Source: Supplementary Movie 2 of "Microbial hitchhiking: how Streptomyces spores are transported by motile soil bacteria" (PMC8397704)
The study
The authors mix spores of Streptomyces coelicolor, a nonmotile soil bacterium, with motile soil bacteria, mainly Bacillus subtilis, and use agar plate assays, mutants and light and electron microscopy to ask whether and how the two interact.

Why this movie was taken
It is the mixed sample, paired with another movie of dyed spores alone. Spores were stained with the fluorescent styryl dye FM2-10 and rinsed; B. subtilis cells, which carry no label, were then added. After about 5 min at ambient temperature, a drop was put on a glass slide under a coverslip and filmed on a fluorescence microscope with a GFP filter. Bright green reports the dye put on the spores; the unlabelled bacteria also appear, as dim or dark outlines in the same green-tinted image. Single panel. The exact B. subtilis strain, frame interval and scale are not stated; the file has many repeated frames (about 50 distinct of 342).

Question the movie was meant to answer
When B. subtilis cells are present, where are the dyed spores relative to the cells, and do spores or cells move?

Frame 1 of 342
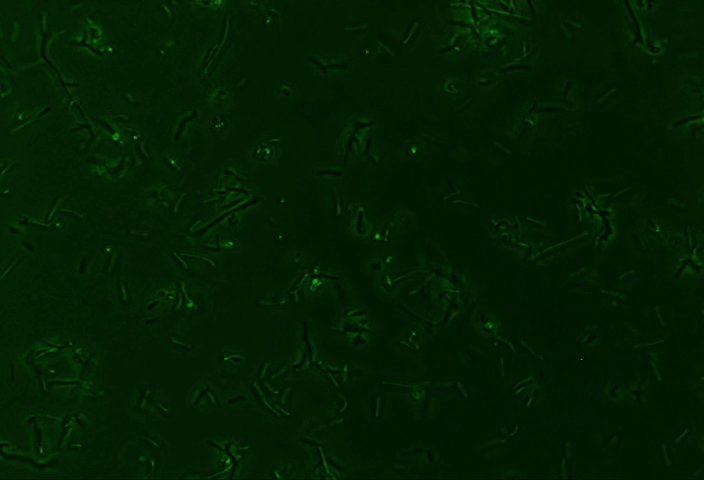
Two soil bacteria share this drop. Streptomyces coelicolor makes dormant, round spores about a micrometre across, wrapped in a water-repellent protein coat and with no means of swimming. Bacillus subtilis is a rod that, when motile, swims by rotating a bundle of flagella driven by the proton gradient across its membrane, and some of its cells grow as sessile chains. The experiment asks whether spores stay independent of the rods or associate with them, and so whether a swimming cell could carry a passenger.

About five minutes after mixing, many spores already lie close to Bacillus. FM2-10, which partitions into membranes and hydrophobic surfaces, marks compact points beside rods, some at or near a cell pole, and a small cluster sits within a group of rods near the centre. Other spores are alone, so association is not universal. Bacillus is present as single rods, end-to-end chains and loose clumps, some dark and some pale, probably because they lie at different depths.

Proximity in one frame does not prove attachment: crowding or settling could place spores beside cells, and some dye may have passed to Bacillus membranes. Flagella are too thin to resolve here. Shared movement of a spore and a rod would be stronger evidence.

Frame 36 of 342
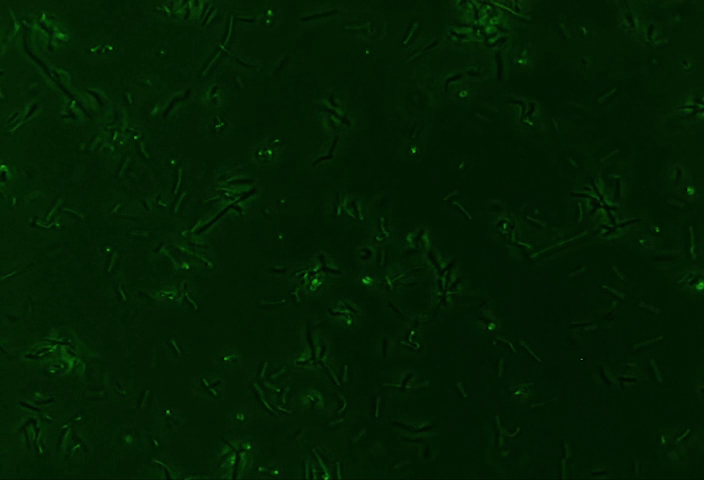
Bacillus cells in suspension turn and shift while cells on the glass stay put, and some spores are turning up in new places near them. Rods and small clumps rearrange from image to image. The rods that can be followed also share a slow average shift in one direction, so part of this motion is probably drift of the fluid; close neighbours that hold still are likely stuck to glass and cannot report a current. Flagellar rotation may add to it, with Brownian jostling, but no rod can be followed on a swimming run, and fast swimmers could be missed between images. The cell groups left of centre and near the lower left change arrangement repeatedly, as loosely linked cells would.

Several isolated spores hold their positions throughout, as expected for a nonmotile cell resting on or stuck to the glass. By contrast, a bright group of spores now lies near the rods just right of the central cluster, where there was none at the start, and others have appeared near the right edge. Bacillus may have carried or pushed some of them, but spores could also have drifted in or entered focus from another depth. The central spore cluster stays in place as rods around it shift, so contact does not always yield transport.

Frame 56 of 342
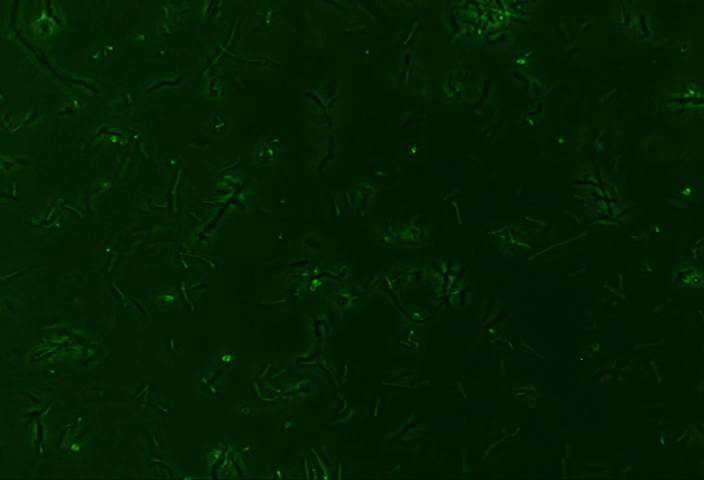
Bacillus cells keep moving, but many are anchored, so much of their motion is swinging and turning in place. Below the central spore cluster, a chain bends and sweeps its upper arm while its branching base stays put, as expected if part of it is stuck to glass or neighbours. Flagellar thrust from attached cells could drive this, though jostling and fluid drift may also contribute.

Spores follow some of this activity. A small clump just below and right of the central cluster turns and its spore signal shifts with it, then dims, probably as it rotates or tilts out of focus. To its right, rods form an arc with a spore near its lowest point, by a cell end or junction.

The bright spore group I noted right of the central cluster has gone. The spore a short distance above it is a different one: it has lain beside a short bent rod since the start, blurs midway, then sharpens after moving a fraction of a rod length with that rod still next to it. This is a modest shared movement, compatible with contact but also with both drifting together.

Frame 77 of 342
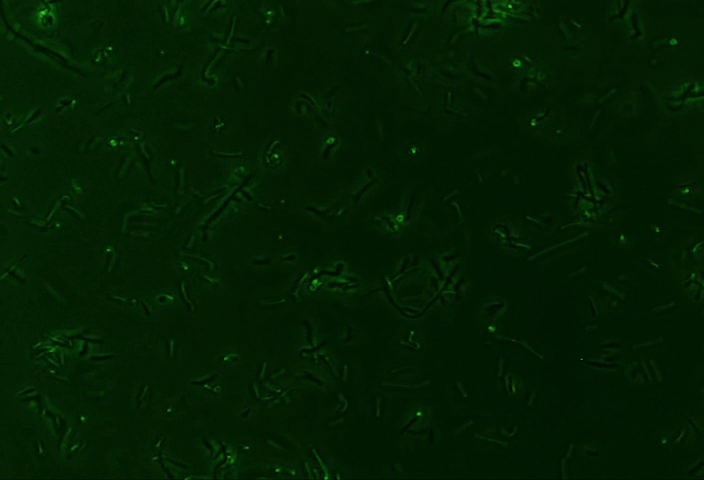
Some spores keep company with Bacillus cells, while some apparent pairings are probably rods seen end-on. The best case for attachment is at upper right, where a spore stays at the tip of a rod throughout while the cells around it rearrange. At upper centre, one cell of a bent two-cell chain shortens as if tipping upward, and a bright point then replaces it at its partner's end. Near the bottom, part of a longer chain shortens in the same way before a bright point marks its tip. Both fit a Bacillus cell standing on end better than a spore delivered to a pole.

Above the arc, a blurred group turns until a bright point comes sharply into focus beside rods, next to the spore that already lay there with its bent rod. This fits cells and spores tumbling as a unit, or another upright rod. The rod cluster to its right swings its upper cells from crossed to nearly parallel, its base barely moving.

Contact can also be brief: the arc persists, but the spore at its lowest point is no longer visible. Tilting out of focus could explain some losses. The lone spore at upper centre-right stays fixed.

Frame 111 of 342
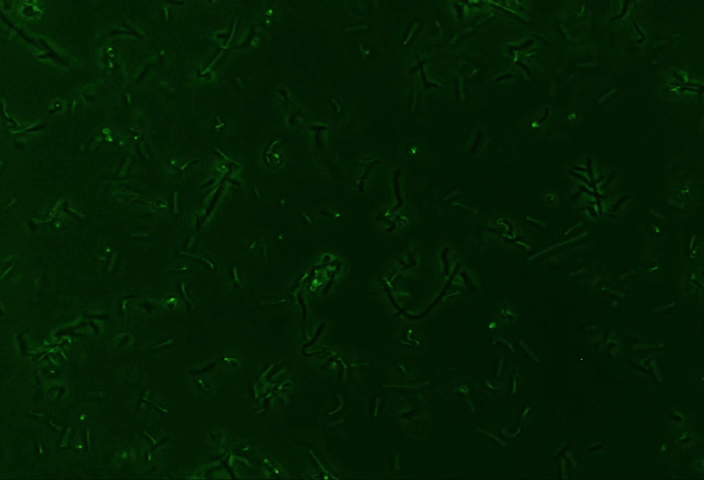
Bacillus keeps turning while partly anchored, and one supposed spore proves to be a rod while the best pairing holds on. At upper centre, the bright point at the rod end opens midway into a short dark cell lying across its partner, so it was a chain member standing upright and not a spore that later detached. The similar point near the bottom is lost early, with short rods left at that place.

In the splayed cluster on the right, the upper rods open from nearly parallel into a branching array while its base hardly moves, again fitting tethering at one end. Below the central spores, a chain straightens until its upper end meets their group. Rods there fold around the spores, which barely shift, so the spores are probably stuck to the glass.

The upper-right pair still holds, strengthening the case for adhesion. A sharp bright signal emerges at the upper end of the long diagonal bundle and persists, through arrival of a spore, refocusing or another upright rod. A spore briefly visible at lower right suggests passage through the focal plane, but shows no carrier.

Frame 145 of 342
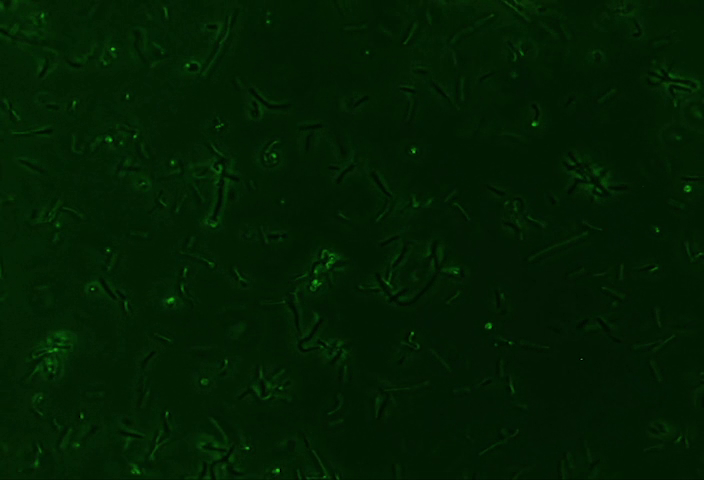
Bacillus cells keep folding their groups into new shapes, while several spores act more like fixed points than passengers. At lower left, the loose raft with its trailing chain curls into an arc early on, then contracts into a compact, partly defocused clump. This suggests linked cells folding and lifting together through cell-to-cell adhesion, perhaps with flagellar thrust. The branching cluster on the right likewise collapses into a crossed tangle.

The upper-right spore still touches its rod's pole, but the rod swings about it while the spore stays in place. That supports adhesion, though with the spore or pole probably anchored to glass, so it does not show transport. The bright spore above the lower-left raft loses one neighbouring chain and later gains another rod, also without moving.

Midway, bright signal appears at the lower end of the long bundle as it swings upright, and stays there, dimmer by the end. Delivery of a spore, rotation into focus or a rod tipped on end could explain it. A spore at lower right appears only briefly, again with no traceable carrier.

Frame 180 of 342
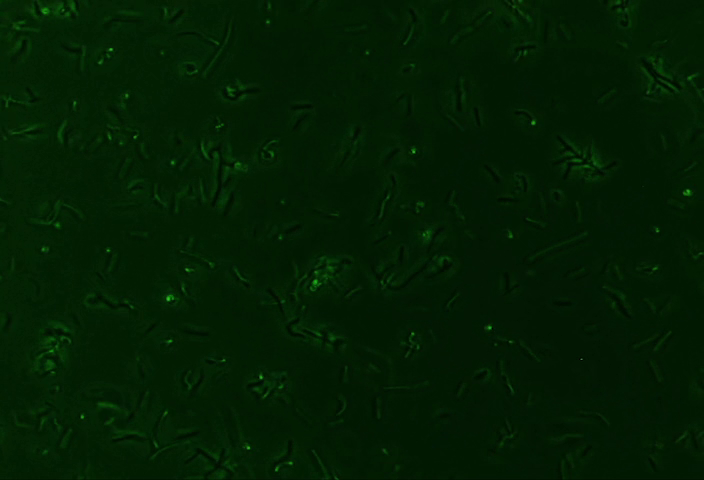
Bacillus groups keep turning and reopening, and one whole cluster is drifting as it does so. The tangle on the right opens into splayed rods early on, with a bright signal near its middle. By the end it is a herringbone-like array, that signal has gone, and the cluster lies about a rod length nearer the upper-right pair. Suspended rods elsewhere share this direction on average, so a slow fluid current may carry it. The arc also loosens. A blurred spore signal near its upper rods sharpens, then softens slightly, which fits a spore moving through depth with or past them.

The signal at the long bundle's lower end broadens and is replaced by a short dark rod lying across that end, so it was probably a Bacillus cell tipped upright and not an attached spore. Late on, another signal appears beside the bundle's upper end, but I cannot link the two.

At upper right, the rod swings leftward about its spore, which again barely moves. This pairing has outlasted many changes nearby, supporting adhesion at an anchored contact rather than transport. The central spores also stay put as surrounding rods rearrange. Lower right, a spore appears briefly and shifts slightly before vanishing; drift or carriage could explain it.

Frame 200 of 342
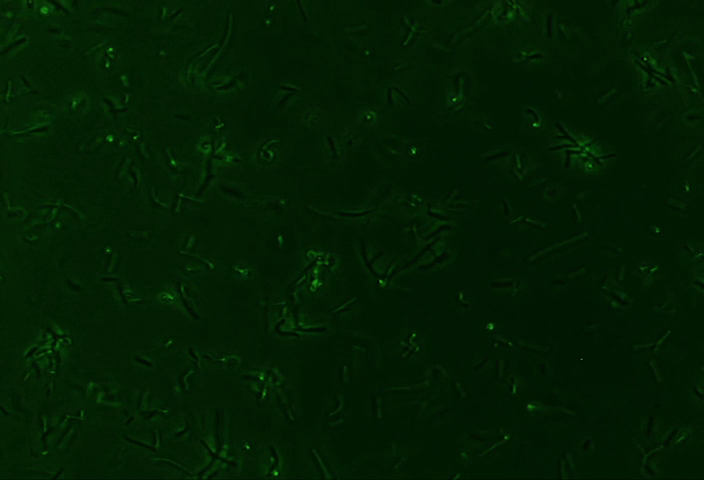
Bacillus groups are again unfolding, and spores shift depth and arrangement within them. The arc opens into a broad V, and spore signal builds up gradually at the V's lowest point. This is not the spore lost from the arc earlier: it lies well over a rod length away, at the tip of a short pale rod that has kept its place beside the arc since the start. A spore coming into focus, or a new arrival, could account for it. Near the arc's upper rods, the blurred spore signal fades early. On the right, a sharp bright signal emerges beside the herringbone array where a pale, hooked rod lay just before, so it may be a rod turning on end. The lower-left raft spreads back into separate rods.

I should qualify "stay put" for the central spores: the lower ones hold, but the upper part draws out into a narrow column as rods leave, so only part of the cluster seems anchored.

Polar contacts continue. The upper-right pair persists as its rod turns, and a spore stays at a rod tip near the lower right for most of the interval. At the end, a spore appears nearby with a blurred, trailing rod. This could be carriage, but its path was not captured.

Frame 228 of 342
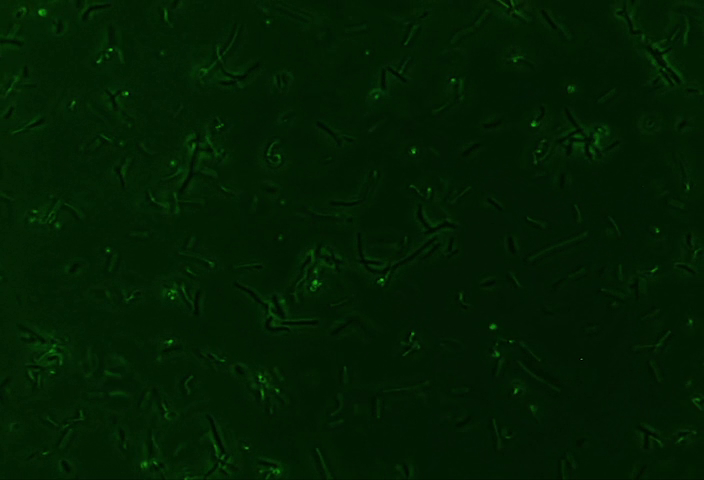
Spores at anchored contacts are outlasting signals in freely turning Bacillus groups. The spore at the lowest point of the V brightens and stays visible throughout at the tip of its short rod, supporting a lasting contact there. The upper-right pair also persists. The sharp signal beside the herringbone array on the right is lost late as the rods close in, and a pale, hooked outline then appears on their opposite side. Rods tilting through the focal plane would explain both at least as well as an exchange of spores.

In the central cluster, the lower spores hold while signal in the upper column fades and rods come to occupy that space, again suggesting that only the lower spores are fixed to glass.

One isolated spore at upper centre shifts over several frames, mostly late and while out of focus, and ends just below a bent pair of rods. It shows an approach to cells, but no carrier is resolved. The rods and spore both move the way suspended cells elsewhere are drifting, so a current could explain it, as could a swimmer at another depth. Spore signal at a rod junction left of centre is conspicuous only briefly midway.

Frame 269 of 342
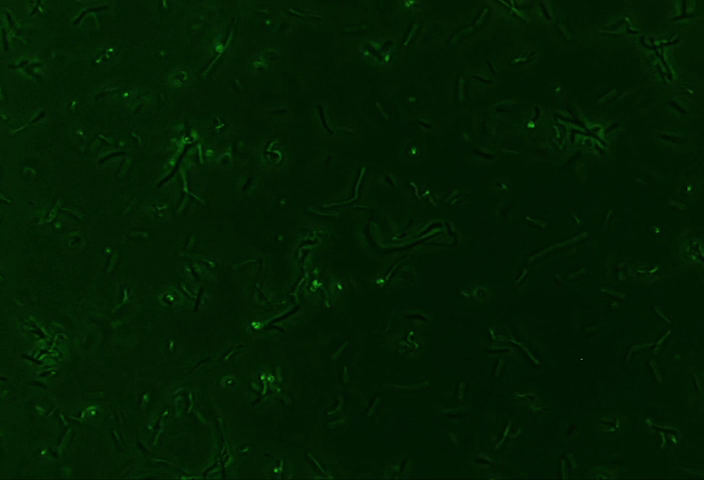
Bacillus is regrouping around spores, and one anchored contact now proves to be local. The spore at the lowest point of the V stays put with its short rod while the longer curved chain draws upward into a separate loop. The spore is therefore held by that rod's end or the glass, rather than by the V as a whole.

Below the central cluster, the branching chain folds from an open fork into a diagonal bundle, and late on a bright signal emerges at its lower end, where the chain had ended in a hook. Rotation of a spore into focus, capture, or the hooked cell standing on end could explain it. Another spore appears beside the fixed lower central spores midway and persists, but no approach is seen.

At upper centre, spore signal shifts from just below the bent rods into contact with them as the group turns. The group then passes over a separate bright point that never moves, while its own signal reappears at another rod end. This fits capture or carriage, though frequent defocus prevents a secure identity. Spore signal also returns at the long bundle's upper end, while the upper-right pair still holds.

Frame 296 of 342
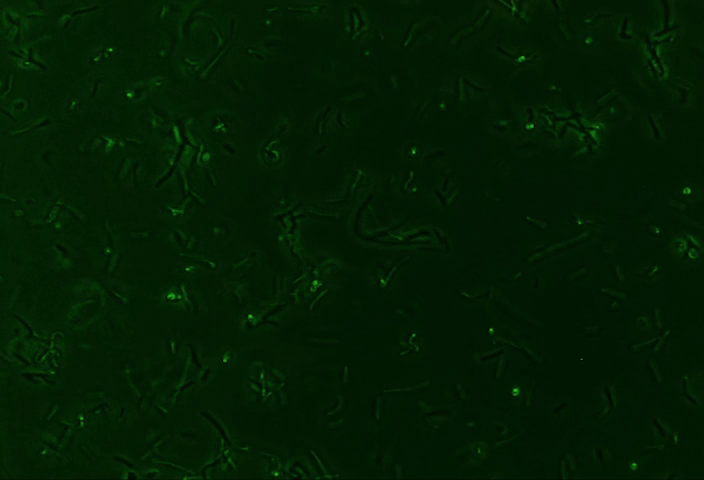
A small Bacillus group moves with spore-like signal attached, the best sign of shared transport so far, though not of swimming. At upper centre, the bent rods migrate by several spore widths away from the central cluster, in one direction across successive frames, and bright signal goes with them, dimming and changing pattern as the rods fold into a narrow loop. Other suspended rods and clusters are shifting the same way on average, only more slowly. The group may therefore ride a current that runs faster at its depth, with flagellar thrust possibly adding to it. The lone spore at upper centre-right stays fixed, but a spore stuck to glass cannot test for flow.

Elsewhere contacts are brief or anchored. Far left of this group, a bent rod comes beside a nearly stationary spore, swings over it, then blurs away. The signal at the diagonal bundle's lower end shifts slightly as the rods loosen late, so it seems tied to them rather than to the glass. The upper-right and V-point spores hold.

The long bundle loses its upper spore signal, while signal emerges beside its lower end. The spore I said persisted beside the fixed central ones disappears early, so that contact was transient or went out of focus.

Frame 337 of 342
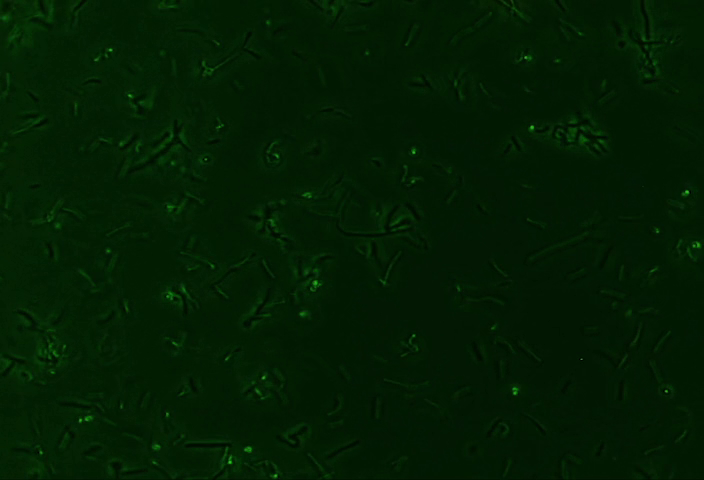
Bacillus groups are still remodelling, and spores sort further into those held in place and those lost from moving rods. The long bundle swings toward lower left and breaks from the spore signal at its lower end. That signal stays behind, and the spore beside the bundle keeps nearly the same position while sharpening from a soft blur. Both are therefore more likely held by glass or other neighbours than by the bundle. Further upper left, a spore fades as dark rods turn around it, then reappears at the same site, showing that a vanished spore need not have left.

The diagonal bundle loses its lower-end signal early, through release, defocus or a cell lying down, so that contact did not prove lasting. The V-point spore, so durable until now, dims too, although its short rod remains.

The small group that seemed to carry spores drifts on toward the edge of the field and cannot be followed with its spore signal to the end, so transport remains possible but brief. The lone spore at upper centre-right has not moved, which shows that it is stuck, not that the surrounding fluid is still.

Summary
*Streptomyces* spores cannot swim, so any displacement must come from *Bacillus*, fluid flow or diffusion. By frame 1, about five minutes after mixing, many dyed spores already lay beside rods or chains, and others were alone. *Bacillus* kept swinging, folding and regrouping throughout. Two layers behave differently: many rods and spores are stuck to the glass and never move, while suspended rods and clusters turn and also share a slow drift in one direction. The right-hand cluster travelled about three rod lengths this way, ending beside the fixed upper-right pair. Flagella may drive some of the turning, but no swimming run was captured.

The spores behaved in three ways. Some were fixed, probably to glass: the lower central spores and a lone spore at upper centre-right held from frame 1 to 337. Some kept rod contact while barely moving: the upper-right spore stayed at a rod's pole as the rod turned (frames 77 to 228), and by frame 337 other rods crowded beside it. Other bright points appeared in or vanished from moving groups, but several of these were probably *Bacillus* cells standing on end: at upper centre, a chain member became a bright point (frame 77) and then lay down again as a dark rod (by frame 111). The clearest shared movement came between frames 269 and 296, when spore-like signal shifted with a group of bent rods heading the same way as the general drift, only faster. The frame interval is unknown, so no speeds can be given.

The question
Partly answered. Dyed spores are often beside *Bacillus*, including at poles or junctions and within clumps, although some remain alone (frames 1, 77, 180, 228, 337). Rods and groups clearly move. Most spores that can be followed stay nearly still, while a few signals shift with rods, best between frames 269 and 296. The upper-right pair supports adhesion but not transport. Carriage by swimming is possible but not shown: drift moves suspended rods anyway, upright rods can look like spores, defocus interrupts tracks, repeated frames limit time resolution, flagella are unresolved and crowding alone gives some contacts. In the paired spores-alone movie, about 7 in 10 bright points kept their place to the end, against about 4 in 10 here. Bright points do turn over more with *Bacillus* present, but upright rods contribute to that figure.

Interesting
1. Spores sometimes meet rods at a pole, most clearly at upper right. *B. subtilis* flagella emerge around the cell body, but their bundle trails behind a pole, so spores might be caught there; polar surface adhesion could also explain it. Sure of the upper-right contact, unsure of a preference because I did not count contacts and some polar points are end-on cells. Test with labelled flagella, a separate channel for spore dye, flagella-less and paralysed-flagella mutants, and contact positions compared with random placement.

2. Rods pivot around or crowd beside apparently anchored spores, which may act as attachment points for *Bacillus*. Fairly sure of the pivoting at upper right, less sure that the spore rather than the glass holds the rod, and drift may have brought the crowding rods there. Test on non-stick glass, with inert beads of spore size, and with spores lacking surface proteins.

3. Chains and clumps repeatedly fold into loops, branching arrays and tangles, such as the herringbone array at frame 180. Mixed swimming and sessile cells may cooperate or compete mechanically, affecting spore capture. Sure of the remodelling, unsure of the cause, since flow and Brownian motion could also drive it. Test with a motility-gene reporter, with mutants locked in either state, and in a sealed chamber without drift.

